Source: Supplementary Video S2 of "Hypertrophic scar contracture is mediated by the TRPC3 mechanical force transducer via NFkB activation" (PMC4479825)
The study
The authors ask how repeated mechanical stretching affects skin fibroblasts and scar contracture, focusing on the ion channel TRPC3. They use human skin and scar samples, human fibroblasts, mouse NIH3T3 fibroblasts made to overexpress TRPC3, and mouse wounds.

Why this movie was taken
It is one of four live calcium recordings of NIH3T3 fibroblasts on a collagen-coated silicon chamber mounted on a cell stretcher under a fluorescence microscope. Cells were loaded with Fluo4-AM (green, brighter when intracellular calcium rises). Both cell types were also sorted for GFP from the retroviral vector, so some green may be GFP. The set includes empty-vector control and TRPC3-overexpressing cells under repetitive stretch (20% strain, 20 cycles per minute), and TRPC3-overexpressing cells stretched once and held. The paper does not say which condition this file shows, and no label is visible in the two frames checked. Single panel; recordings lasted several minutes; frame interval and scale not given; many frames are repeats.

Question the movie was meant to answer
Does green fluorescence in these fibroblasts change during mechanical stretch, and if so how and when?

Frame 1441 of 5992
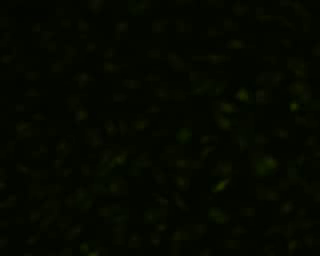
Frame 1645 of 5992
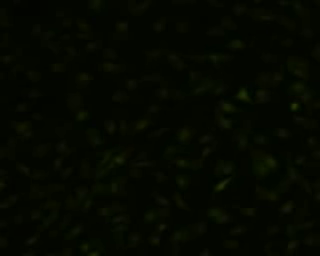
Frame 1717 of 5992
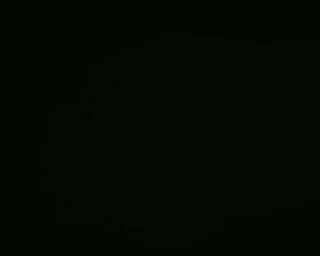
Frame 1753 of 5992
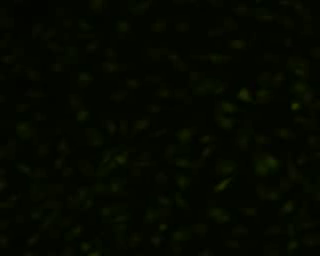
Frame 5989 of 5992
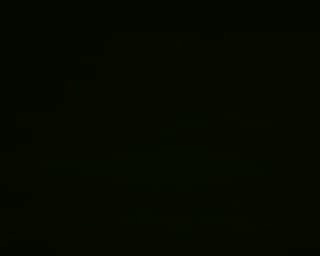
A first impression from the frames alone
Calcium builds up over about fifteen cycles instead of jumping at the first stretch, then eases while cycling continues. Measured in the notes: the median cell climbs to about 2.4 times its starting Fluo4 signal, plateaus near frames 3600-4400, then declines although haze cycles go on. A directly gated channel that opened and closed with each stretch, with normal pump clearance, would be expected to reach its cycle-averaged level within a few cycles. Inference: a slow integrator sits between stretch and calcium. Candidates are diacylglycerol build-up opening TRPC3, accumulating extracellular ATP, channel insertion into the membrane, sodium loading that reverses Na/Ca exchange, or progressive failure of clearance. The late easing could be adaptation, bleaching or poorer focus.

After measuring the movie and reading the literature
Slow calcium build-up over many stretch cycles
In one dish of stretched fibroblasts, inferred to overexpress TRPC3, the calcium dye roughly doubles over more than twenty stretch cycles in 106 of 121 cells (above 1.5-fold), as the authors broadly state, but in their second such dish 20 of 62 cells brighten within about six cycles.

What cannot be tested comes first. There is no unstretched dish, no second stretch rate, no stop, no drug and no ratiometric dye, so no movie identifies what lies between stretch and calcium. The dish identities rest on the order of the supplement's list.

The slow rise is there. The cells come into focus once per cycle, always at the strain of the first frame (scale 0.999-1.002), so what is measured is the calcium left between stretches. Of 121 cells, 106 end above 1.5 times their start and the median reaches about 2.0, not 2.4. Fifteen cycles is near the midpoint of a rise lasting about 22. The inferred control does not show it, and the inferred held-stretch dish dims.

The rise starts late. In 93 of 121 cells it is steeper in episodes 9-17 than in 1-8, and 192 of 200 resamplings favour a sigmoid. The lag is present in the brightest third of cells, so video compression of dim signal is unlikely to create it all. This speaks against identical calcium pulses with simple clearance, but not against pulses that grow.

Three measurements went against a clean reading. Sharpness rises with brightness (r 0.70), though a blur test limits its effect to roughly 15%. Step size per cell is close to noise, and 15 of 108 cells may jump. Most important, in the other cyclic dish 20 of 62 cells respond by episode 6, against 8 of 121 here. Slowness is therefore not a general property of these cells under stretch. The two dishes also differ in cycle length in frames and magnification, and one dish each cannot separate biology from set-up.

The late easing is seen in 101 of 121 cells, about 12%. Defocus explains part at frames 4991-5551 but not at 5881, where sharpness is as good as at plateau. Bleaching, dye loss and adaptation remain open.

The core is printed in PMC4479825: fluorescence 'intensified with each stretch', and a 'stepwise increase' suggests 'accumulation of cytoplasmic calcium', with stills brightening to 60 s in Fig. 6b. The paper calls the influx rapid and plots no kinetics. Slow stretch-driven calcium gain with TRPC3 as suspect is also discussed in heart muscle (PMC7069251). What remains is quantification and a weak lead about early and lagging responders. An extracellular ATP route stays possible because ATP responses are prolonged in TRPC3 cells (Fig. S2), but it is inference.

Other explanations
1. Slow clearance with constant pulses: for, flat hold; against, lag in 93/121 cells, also in bright ones. About 25%; pulse size may itself grow.
2. Asynchronous steps: 15/108 cells have a step above noise; may contribute, does not account for the population.
3. ATP building up in medium: supplementary Fig. S2 shows prolonged ATP responses in TRPC3 cells, higher peak in control; detached bright clumps cross from about frame 2771, after most of the rise. About 15%, untested.
4. Focus: contributes up to roughly 15% of signal, not a doubling.
5. Illumination alone: first 71 frames flat at 5.1-5.3 before the first haze, and S4 dims; no unstretched dish, so about 7%.
6. Late fall. My earlier suggestion that defocus explains it is weakened: at frame 5881 sharpness is 0.856, no worse than at plateau, with F 9.87 against 11.7. At 4991-5551 sharpness is 0.79-0.80, worth about 4-5%. Bleaching (S4 loses about a third), dye loss (haze keeps rising 9.0 to 10.2) and adaptation remain; bright cells fall more (2.07 to 1.58) than dim ones (2.19 to 2.06) between episodes 22/28 and 33.

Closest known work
PMC4479825 (opened): nearest; same movie, states stepwise accumulation. Left over: numbers, lag, late fall, different timing in two dishes.
PMC7069251 (opened, passages): cardiac slow force response; calcium transients grow over minutes after stretch, TRPC3/6 candidates. Differs: myocytes, maintained stretch.
PMC4203723 (opened, passages): prolonged pull starts calcium oscillations in stem cells, needing influx and PLC. Differs: single held pull, oscillation.
PMC9162487 (opened, passages): cyclic stretch and ERK in airway muscle with calcium-channel dependence; images ERK before and after 0.5-1 h stretch, not calcium cycle by cycle.
PMC5292202, PMC7921104: search openings only.

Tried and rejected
Failed registration script, replaced. Whole-frame brightness dropped because of floating clumps. No time calibration: cycle length 140-180 frames in S2, 63 in S3, 133 in S1, so cycles and time are confounded. Fig. 6b not matched to a movie. Withdrawn from the first version: that no focus measure rises with brightness; that only 3% of narrow fits excludes steps; that defocus is the leading account of the late fall. Logistic widths are loose (upper quartile 21 episodes, near the range observed). Nine searches, open papers only.

